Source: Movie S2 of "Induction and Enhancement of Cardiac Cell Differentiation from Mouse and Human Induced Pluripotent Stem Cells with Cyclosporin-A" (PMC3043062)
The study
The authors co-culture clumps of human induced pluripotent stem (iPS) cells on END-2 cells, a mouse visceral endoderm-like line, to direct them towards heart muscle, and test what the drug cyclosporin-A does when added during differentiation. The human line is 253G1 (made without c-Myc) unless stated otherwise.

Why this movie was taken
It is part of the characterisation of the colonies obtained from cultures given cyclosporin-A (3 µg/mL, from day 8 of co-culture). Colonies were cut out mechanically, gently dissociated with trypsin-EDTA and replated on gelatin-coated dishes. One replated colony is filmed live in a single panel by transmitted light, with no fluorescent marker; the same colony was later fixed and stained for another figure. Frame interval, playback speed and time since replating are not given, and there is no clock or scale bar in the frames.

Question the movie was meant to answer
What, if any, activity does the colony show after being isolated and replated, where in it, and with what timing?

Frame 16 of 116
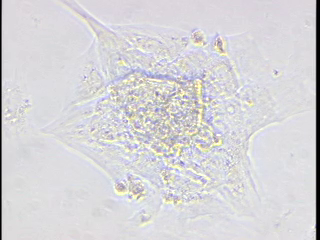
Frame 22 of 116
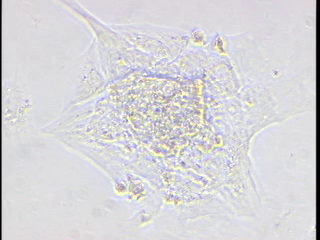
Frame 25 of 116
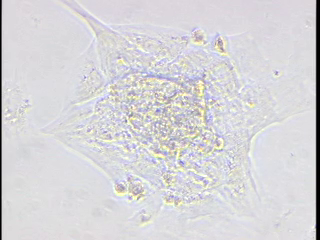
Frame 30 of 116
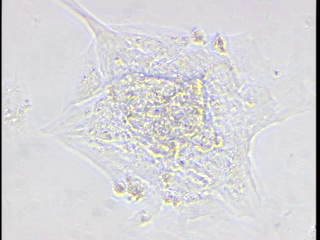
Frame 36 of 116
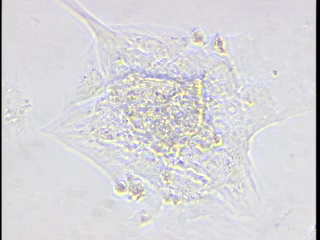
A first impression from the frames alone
One skirt region contracts with the core but lets go about four frames later, hauling the relaxed colony toward itself at every beat. Seen: after each of the five contractions this skirt is still about 2-3% short when the core has regained or nearly regained its resting area. The core then slides at constant size as this skirt lengthens, until about 13 frames after onset. The opening slide (frames 4-10) looks like the tail of an earlier beat. A sheet only dragged by the core should recover with it, and a vacuole-like body here travels farther inward than the core border. Known: in whole hearts, segments that stay short after their neighbours relax (post-systolic shortening) can reflect delayed relaxation, late activation or passive recoil. Inference: a small two-dimensional version may exist here, with thin spread cells that have longer calcium transients or action potentials than the piled-up core. The background mentions no regional difference.

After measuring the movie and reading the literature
One side of a beating colony relaxes late
In one beating patch of human stem-cell-derived heart muscle, in 5 of 5 beats, a thin sheet on one side stays short, and part of it shortens further, just after the thick centre has relaxed, while the relaxed centre sits slightly past its resting place before sliding back; why the sheet lets go late was not tested.

What could not be tested comes first: there is no calcium, voltage, force or cutting experiment on this colony, and no second replated colony filmed for motion. So the cause is open, and everything below concerns one colony and five beats.

Movie S2 shows a replated human iPS heart-muscle colony beating steadily, with a piled-up core and a thin spread skirt. The first reader said that the skirt near the bleb-like cell stays short after the core relaxes and draws the core toward itself. The motion is real. Nine frames after onset the core is back at its resting area, yet it sits 0.6-0.8 px right and 0.3-0.4 px down of its resting place in 5 of 5 beats, then slides back by about frame 12-13.

The late region is broader than described. The right and bottom skirts contract with the core and half-relax about 2-4 frames later. The lower-right sheet behaves differently: it is only 1.2-1.6% short during contraction and 3.2-3.6% short just after the core has relaxed, in 5 of 5 beats. A second flow method with a separate reference for each beat agrees, as does template tracking, in which a vacuole moves in 2.6 px and the core edge 1.1 px.

Is the skirt pulling, or recoiling? For pulling: the right skirt shortens about 5% while the core contracts, alpha-actinin covers this colony's outline (Fig. 2H; not registered to the movie), and a simple passive filter misses the lower-right peak. Against: the same filter fits the right skirt well, the bleb overshoot beats its systolic excursion in only 4 of 5 beats, and lower-right sharpness rises 10% during the late phase. I favour active late tension at about 75%. Longer calcium or action potentials in the skirt is one untested possibility; Movie S3, another colony, has one slow calcium sector but no rim-versus-centre difference.

Movie S1, thick and without a skirt, also has repeatable regional differences in relaxation, so uneven relaxation as such is ordinary. By the same post-systolic test, 1 of 192 blocks passes there and 6 of 192 here.

The source paper uses the movie only as evidence of continued beating, and no figure plots motion. Regionally delayed, multiphasic contraction on rigid dishes is known (PMC9299844). What is left as new, within ten searches, is a thin sector shortening most after the core has relaxed and the relaxed core displaced past rest: a new case of a known kind.

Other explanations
1. Mainly passive viscoelastic skirt and asymmetric recoil (about 17%). For: stretched left skirt at release; filter fits left (R2 0.91) and right (0.93) well; overshoot margin small and reversed in 1 of 5 beats. Against: right skirt shortens about 5% in systole; lower-right fit fails. Only a one-pole filter was tested, not a two-dimensional mechanical model.
2. Longer calcium transient or action potential in the spread cells (sub-case of the best reading, about 30%). For: one slow calcium sector in Movie S3, 3/3 transients. Against: one different colony, small difference, pseudocolour inversion, no rim-versus-centre difference; PMC9299844 saw complex motion with homogeneous action potentials. Untested here.
3. Length and load interactions with uniform excitation (sub-case, about 35%). For: model in PMC9299844. Against: its events fall in the high-calcium phase; untested here.
4. Late activation of the lower-right sheet (about 10%). For: late peak. Against: right and bottom start within a frame or so of the core; contraction takes about one frame, so conduction is unresolved.
5. Focus, tracking or the raised core sliding optically over the skirt (about 8%). For: 10% sharpness change at +9. Against: two flow methods, two reference choices, template tracking and a steady background agree.

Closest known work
Nearest: PMC9299844 (opened). hiPSC-cardiomyocyte monolayers on rigid glass or plastic show regionally multiphasic and delayed contraction despite homogeneous action potentials; lost on detachment or hydrogel; a model of unequal cells on a stiff base has some shortening while neighbours stretch. Same: human iPS heart cells on a rigid dish, regions out of step within a beat. Differs: monolayers, motion-amplitude traces, events in the high-calcium phase. Left as new: in one colony, a thin outgrown sector that shortens most after the thick core is back at resting area, with the core displaced past rest.
PMC7511828 (opened in passages): hiPSC-cardiomyocyte sheets, relaxation fastest in the centre and propagating to the edge. Same: centre first, edge later. Differs: velocity vectors in large sheets; no overshoot in the passages read.
Abstract only, not opened: PMC3106846 (post-systolic shortening in rat heart), PMC10643565 (3D contractility of hiPSC clusters).

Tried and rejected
Drift: background still. Focus: reduced but not removed, since sharpness rises 10% at the late phase. Looping or splicing. Dependence on the flow method or on a shared reference: rejected by the repeat in 5/5 beats. One-pole passive filter: fails for lower-right, adequate for right, fair for bottom. Overshoot as proof against passive recoil: weakened, 4/5 beats only. Rim-versus-centre calcium rule in Movie S3: not found. Movie S1 as a repeat: repeatable regional relaxation differences, but 1 of 192 blocks post-systolic. Milliseconds: no timing for Movie S2. Registering Fig. 2H: not done.

